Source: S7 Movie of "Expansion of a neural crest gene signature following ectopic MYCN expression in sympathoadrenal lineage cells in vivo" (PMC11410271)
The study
The authors express human MYCN, an oncogene linked to neuroblastoma, in the sympathoadrenal lineage (neural crest-derived precursors of sympathetic neurons) of zebrafish, and ask what it does to early differentiation. They focus on the superior cervical ganglion (SCG), the anterior-most and first-formed sympathetic ganglion.

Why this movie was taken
It is the MYCN-overexpressing member of a live-imaging pair; the control carries dbh:EGFP instead. The larva is sox10:mRFP; dbh:EGFP-MYCN. Green is EGFP-tagged human MYCN driven by dbh; magenta is membrane-bound RFP reporting sox10, a neural crest marker. This is a single merged, uncropped view of an anaesthetised, agarose-mounted larva at 28°C, by confocal with a 20x objective, from about 70 to 118 hours post fertilization. The printed clock runs from 0 to about 47 h 13 min over 74 frames (about 39 min apart, if evenly spaced). Scale bar 70 µm. The SCG is not labelled in the frames.

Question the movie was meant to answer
Where is sox10 reporter signal relative to EGFP-MYCN cells, especially in the SCG, and does either signal change over the two days?

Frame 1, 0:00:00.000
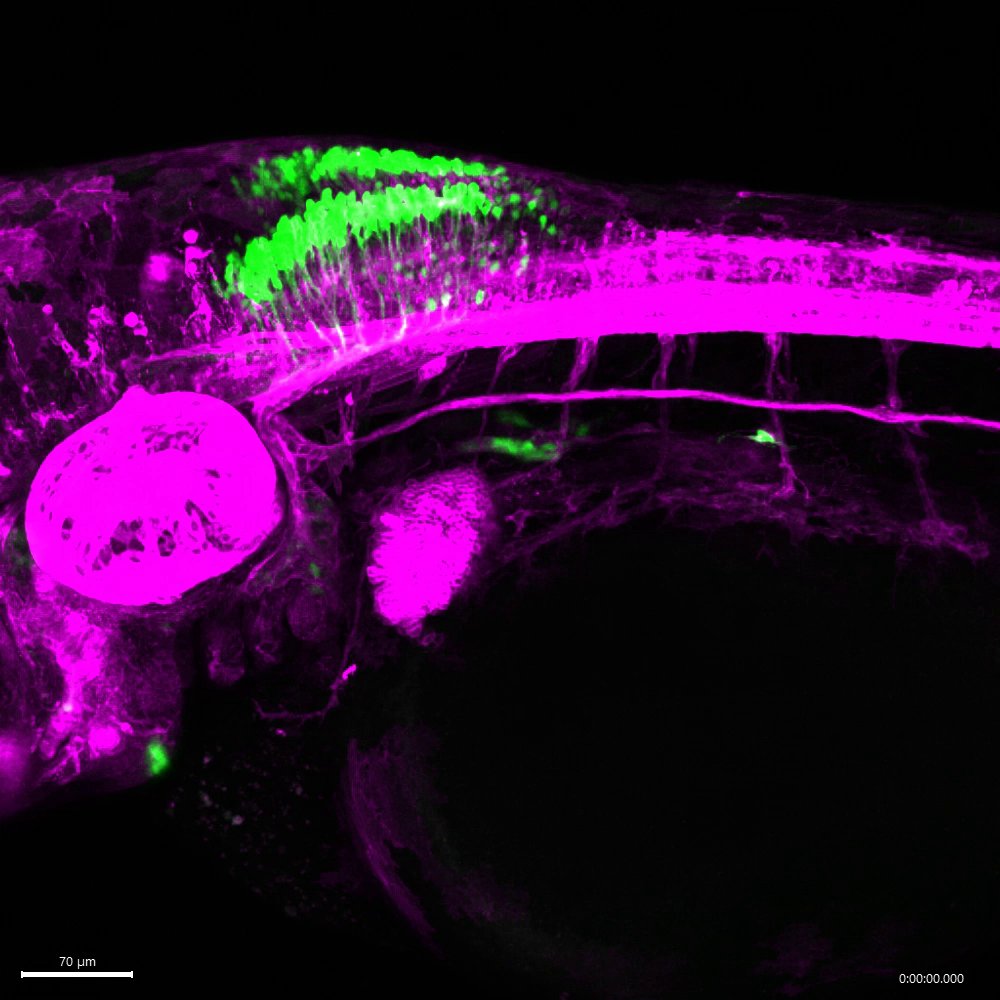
Sympathetic neurons come from sox10-expressing neural crest cells that migrate ventrally to lie near the dorsal aorta, then normally turn sox10 down as they acquire noradrenergic genes such as dbh, which encodes the enzyme that makes noradrenaline. Here the dbh promoter also drives human MYCN, so the test is whether cells that have begun this program keep, lose or regain sox10 reporter. Stable membrane RFP can outlast sox10 transcription.

At about 70 hpf the system is already patterned. The sox10 reporter marks the otic vesicle, the spinal cord (probably oligodendrocyte lineage), nerves with their likely Schwann cells, including what looks like the posterior lateral line nerve, and probable pectoral-fin cartilage.

The strongest EGFP-MYCN is in two dorsal hindbrain rows, whose ventral processes overlap sox10 signal. These are central cells, not sympathoadrenal crest.

The probable SCG is the small elongated EGFP-MYCN strand below the lateral line nerve, just above and behind the fin, fitting the ganglion's known place below the notochord at somites 1–4 (PMC3675015). Weak sox10 reporter lies along it at nearly twice the surrounding level, easily missed beside the saturated ear and cord. These cells may therefore still carry reporter from a recent progenitor state, although thin glia wrapping the ganglion could contribute. An EGFP-positive cell farther back, with a thin headward process and its body about 15 µm from a sox10-positive nerve, may be trunk sympathoadrenal; its pale signal suggests overlap, but a merged view cannot separate co-expression from apposed glia.

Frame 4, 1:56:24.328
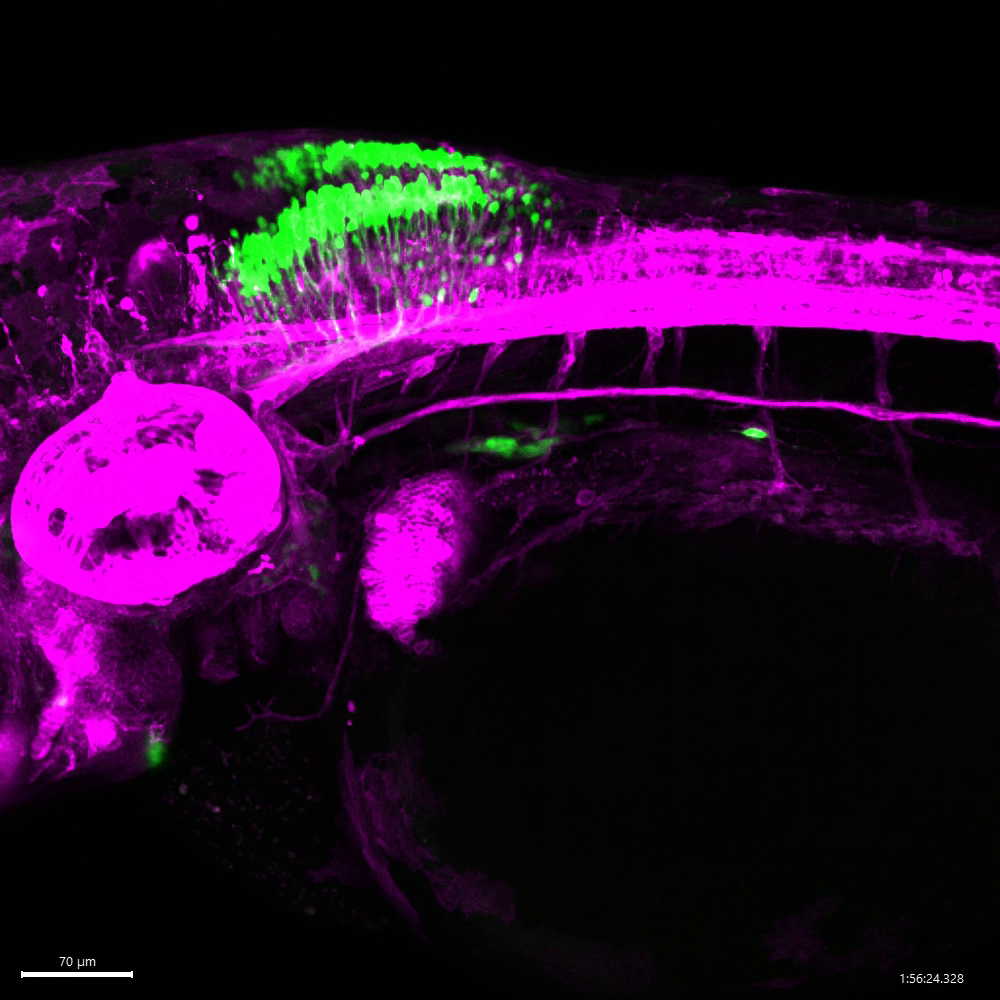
The probable SCG keeps its EGFP-MYCN and its weak sox10 reporter, which still lies along the strand at about twice the surrounding level. There is no gain of reporter, and no clear loss, in these two hours. The cells remain a small cluster below the lateral line nerve; their slightly altered outline could be cell rearrangement or a change in tilt, and gives no clear evidence of division. The trunk EGFP-positive cell stays beside its sox10-positive nerve and remains pale. Its headward process becomes fainter and the body looks compact and oval at the end, suggesting remodelling rather than long-range migration.

The sox10 lineage is more dynamic. Branched hindbrain cells, probably oligodendrocyte precursors, rearrange their processes, while small compact cells appear in new places near the lateral line nerve and ear. They are probably motile crest derivatives such as pigment-cell precursors, but 39-minute gaps prevent secure tracking. The otic vesicle looks larger, with wider reporter-poor gaps, consistent with growth, though a shift in orientation could contribute.

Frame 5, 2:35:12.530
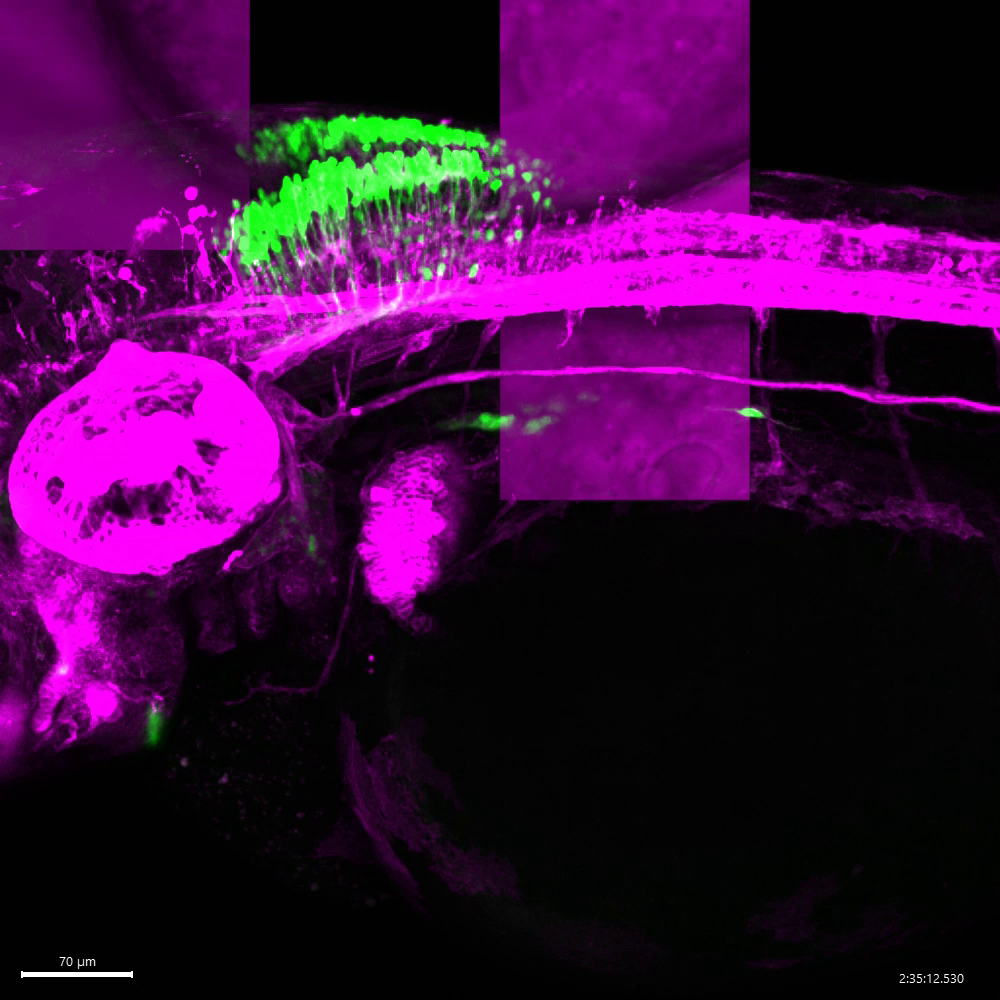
The front half of the probable SCG keeps both EGFP-MYCN and the weak sox10 reporter seen at the start. The rectangular haze over its rear half is an imaging fault, apparently transmitted light in the RFP channel, so the paler cells there cannot be read as co-expression, nor the obscured spinal nerves as lost. A clearer gap now separates two EGFP groups; cells may be shifting within the ganglion, but the haze could hide dim connections, and division is not evident.

The trunk EGFP-positive cell has changed from a compact oval to a spindle with a thin process toward the head and a fainter one toward the tail, while its body stays beside the same nerve. This supports local remodelling, possibly neurite extension. A small sox10-positive cell under the otic vesicle appears to have moved roughly 20 µm along its edge, compatible with a motile pigment precursor. The hindbrain rows otherwise persist, and the larva's general upward shift is drift or tilt rather than migration.

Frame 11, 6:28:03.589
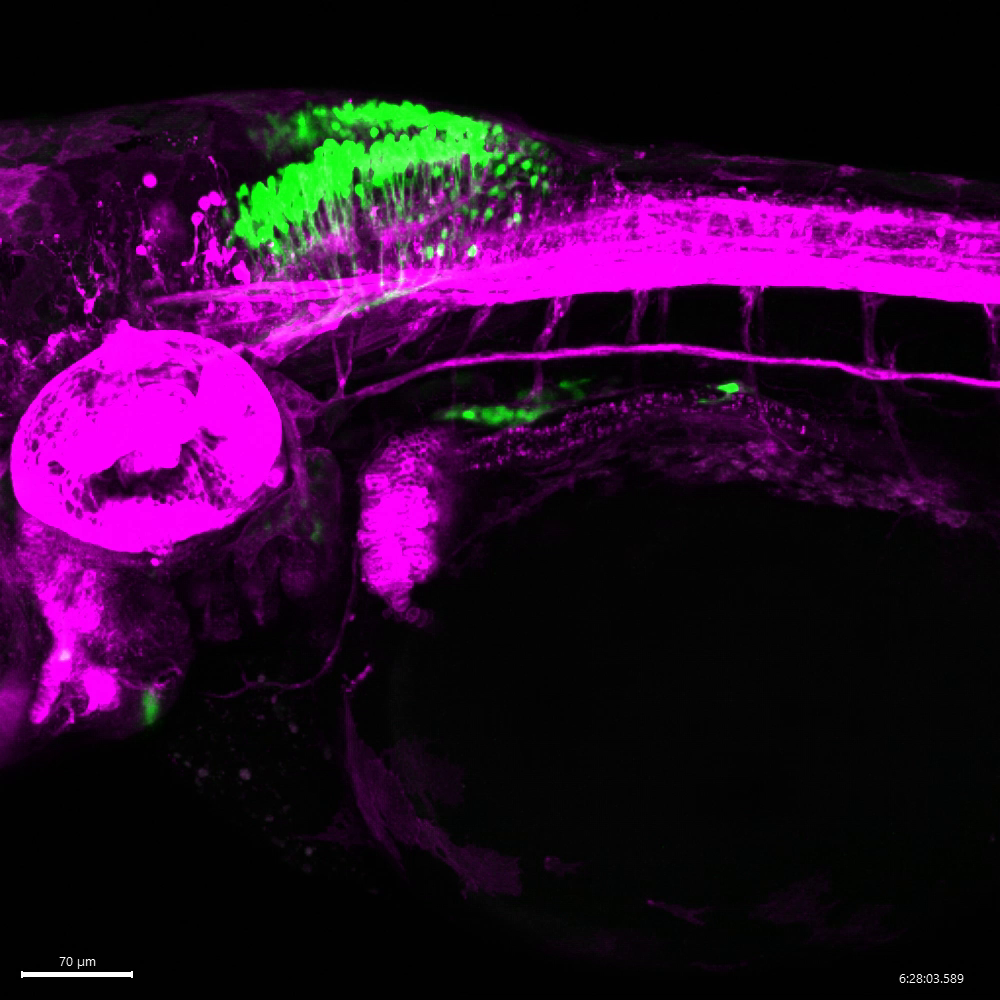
The probable SCG brightens in EGFP-MYCN while its weak sox10 reporter persists at about twice the surrounding level, so its cells advance the dbh program without yet having shed the progenitor's membrane label. With the haze gone, the rear half can be read: a brighter lower strand carries both signals, and a dimmer, more dorsal group extends tailward with less RFP. The lower strand now looks continuous, so the earlier gap was not a lasting separation. The spinal nerves there are also intact.

The trunk EGFP-positive cell stays about 15 µm from the same nerve, but its pale overlap fades, which suggests declining reporter or altered focus more than displacement from glia. Its long headward process gives way to a shorter, thicker one angled ventrally, again remodelling in place.

Just below both, two rows of puncta brighten steadily and outline a curved tube. This is probably the pronephric tubule, whose proximal cells take up small filtered proteins by endocytosis (PMC9235069). The puncta could be internalised RFP or autofluorescence, so I would not read them as new sox10 expression. Gut epithelium is less likely but not excluded. An elongated RFP-positive cell also appears at the front of the yolk, perhaps a migrating pigment cell.

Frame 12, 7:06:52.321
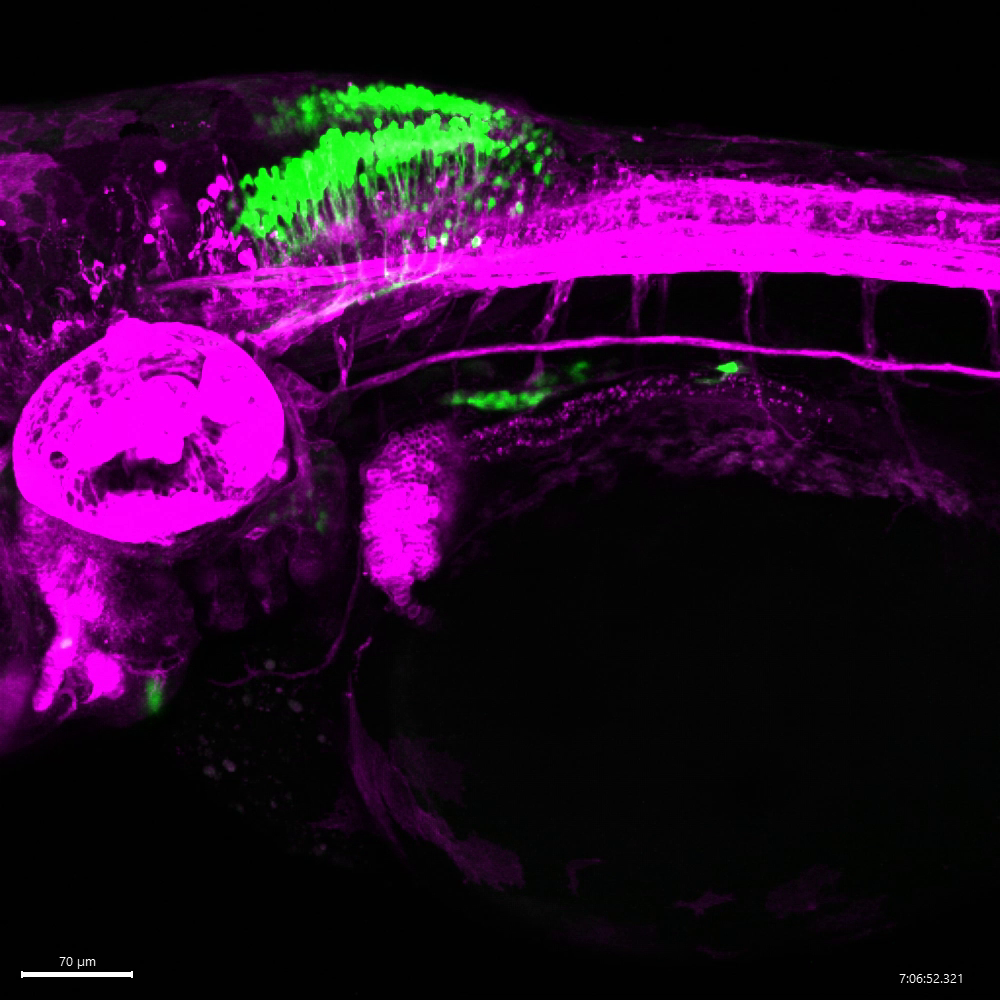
The probable SCG keeps its state: its cells still carry EGFP-MYCN together with weak sox10 reporter, neither clearly changed. The lower strand now resolves into several rounded cell bodies and the dorsal group looks more compact. The whole larva has shifted upward, so tilt or focus could explain this as well as rearrangement, and cell number cannot be judged. The trunk EGFP-positive cell stays beside its nerve and keeps the ventral process, making that process more persistent than the earlier headward one.

Motility is clearest in other sox10-lineage cells. On the lower yolk, one small cell changes from a spindle to a broader, branched shape and advances roughly 10–15 µm tailward beyond the drift, and a neighbour extends a bent process. Both are probably migrating pigment cells or precursors exploring the surface. Hindbrain branched cells also rearrange their processes. The tubule puncta persist without clear further brightening.

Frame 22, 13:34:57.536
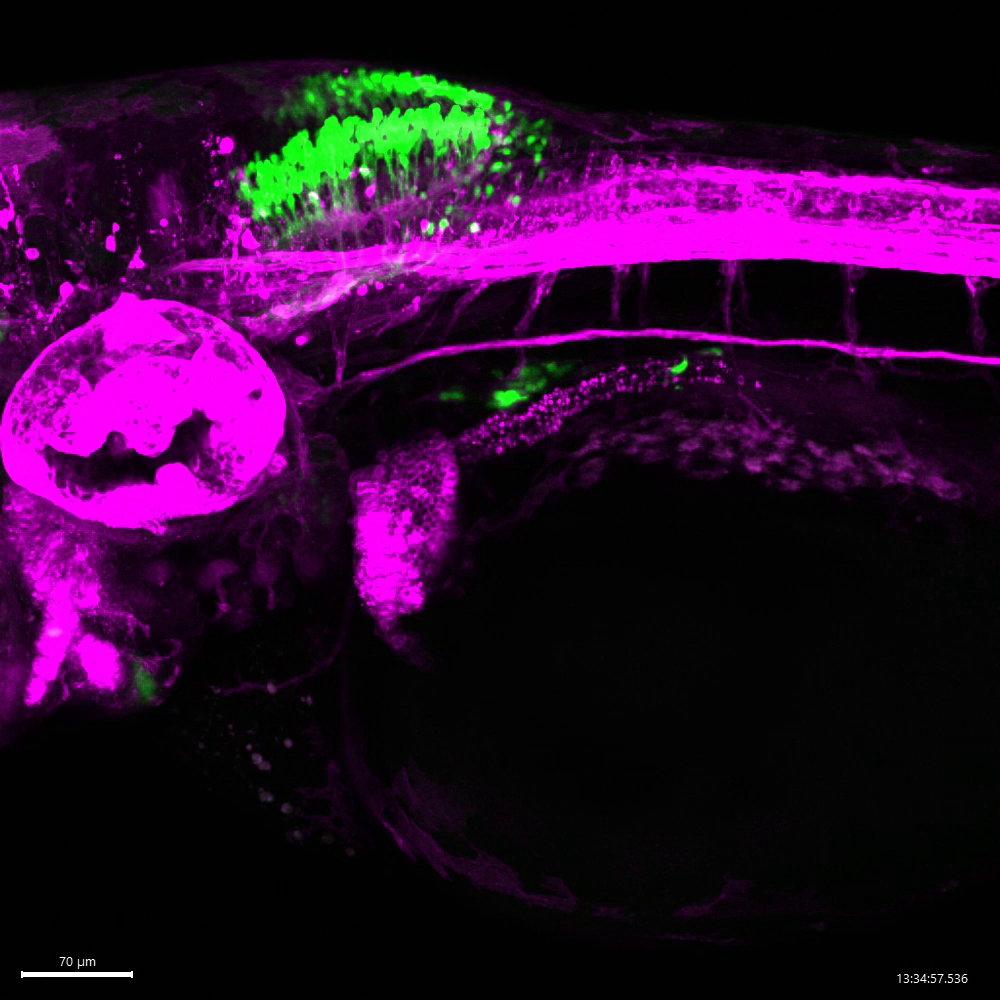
The probable SCG condenses while keeping weak sox10 reporter: its lower EGFP-MYCN strand gives way to a bright cluster against the dorsal group, leaving a small dim patch at the head end. The cluster still carries RFP above its surroundings, while the most tailward dorsal cells carry little, so the ganglion's cells differ in how much reporter they retain. Cells have probably gathered within the ganglion, though tilt could contribute; division or loss is not evident. The dbh:EGFP control also turns from an elongated group into a compact one at about this age, so MYCN need not be the cause.

The trunk EGFP-positive cell leaves its nerve. A dimmer EGFP patch is already distinct behind it by about 9 h, while the bright body still stands upright. Only around 12–13 h does the body pass into its ventral process as a crescent, ending roughly 20 µm farther headward from the nerve. The overlap in time favours a second cell or a daughter over a trail.

The ear is changing shape: a rounded bulge grows from its floor toward the tissue above, probably a semicircular-canal projection. The fin lengthens, and its probable cartilage cells resolve as a honeycomb. On the dorsal yolk a network of reporter-positive cells resolves into a sheet of polygons, probably pigment cells. The tubule puncta brighten again, supporting continued accumulation there.

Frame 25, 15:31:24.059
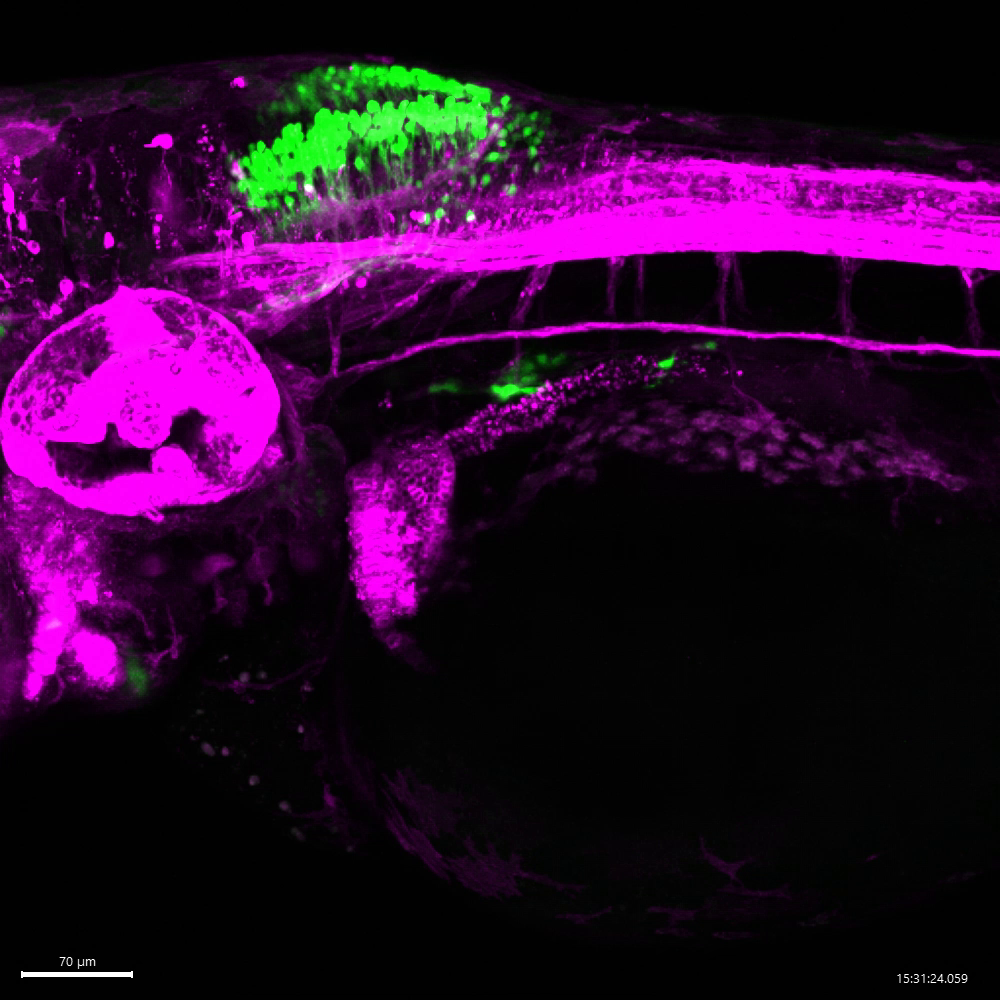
The probable SCG continues to rearrange. Its bright lower EGFP-MYCN cluster stretches tailward into a spindle, while the dorsal group becomes smaller and more separate, consistent with cells or neurites shifting within the ganglion, although a change in tilt could contribute. Weak sox10 reporter persists over the cluster, but the new tailward tip carries EGFP with much less RFP. The first pale speck at that tip lies over the neighbouring tubule's RFP puncta and is therefore not evidence of co-expression.

Farther back, the bright EGFP-positive crescent contracts into a wedge that moves only about 5 µm beyond drift. The dim patch behind it persists, which favours a second cell or a daughter over a passing trail, without proving division.

Other sox10-lineage cells remain motile. Compact hindbrain cells relocate by tens of micrometres, and one sends out a process toward the head; they may be oligodendrocyte precursors, but their identities are uncertain between frames. On the lower yolk, a probable pigment cell turns from flattened to star-shaped. The bulge on the ear floor rises slightly, supporting continued canal morphogenesis.

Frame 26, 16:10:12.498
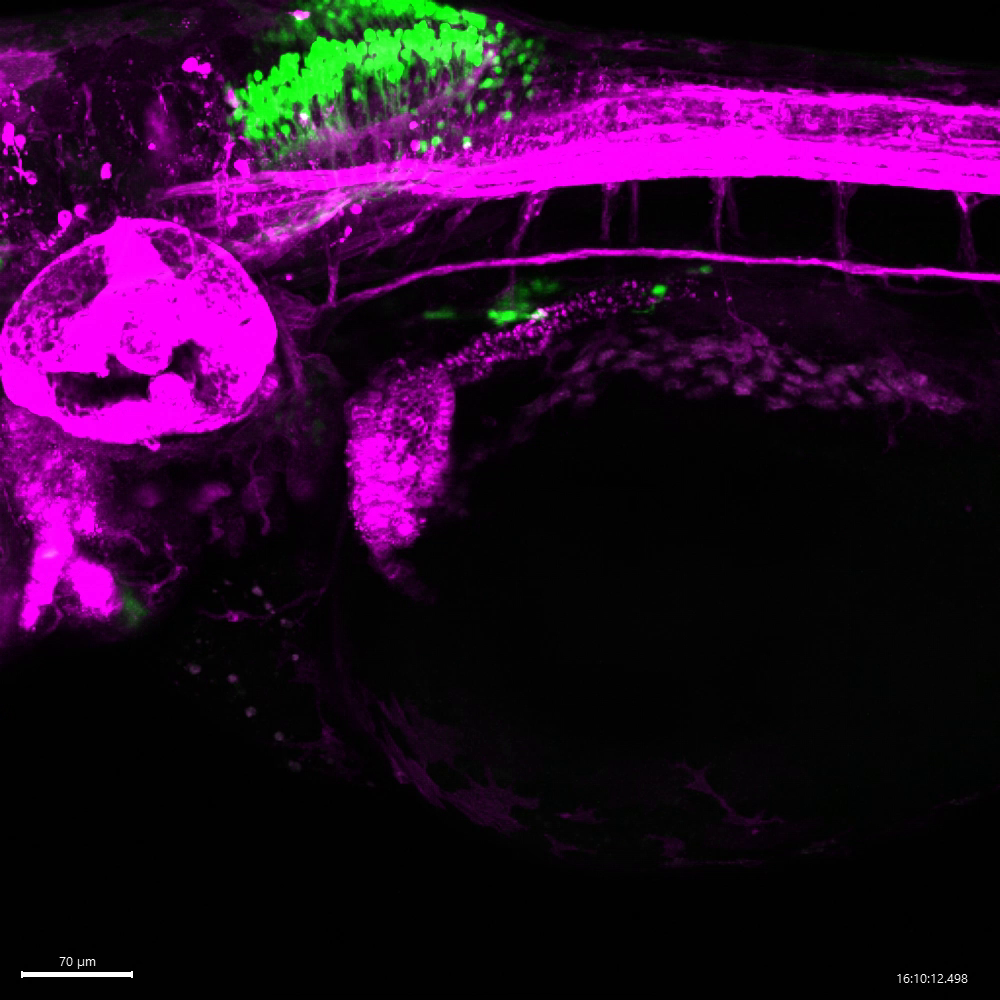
The probable SCG largely keeps its arrangement, its EGFP-MYCN and the weak sox10 reporter over its main cluster. The pale spot at the tailward tip of its lower strand grows into the brightest apparent overlap yet. It lies where the strand crosses the RFP-bearing puncta of the tubule, and with the ganglion isolated that tip is EGFP-bright but RFP-poor, so this is superposition rather than renewed sox10 expression.

The bright trunk EGFP-positive cell withdraws its pointed dorsal end and rounds up, with almost no net movement beyond drift. Rounding could precede division, but no daughters are visible, so process retraction is equally possible. A thin EGFP-positive strand still lies just below it, perhaps its neurite, and the dimmer patch behind persists, supporting a separate cell.

The star-shaped yolk cell stretches into a branched spindle with little net advance, as an exploring pigment precursor would. In the hindbrain, a compact sox10-lineage cell appears roughly 20 µm tailward and two-lobed, if it is the same cell.

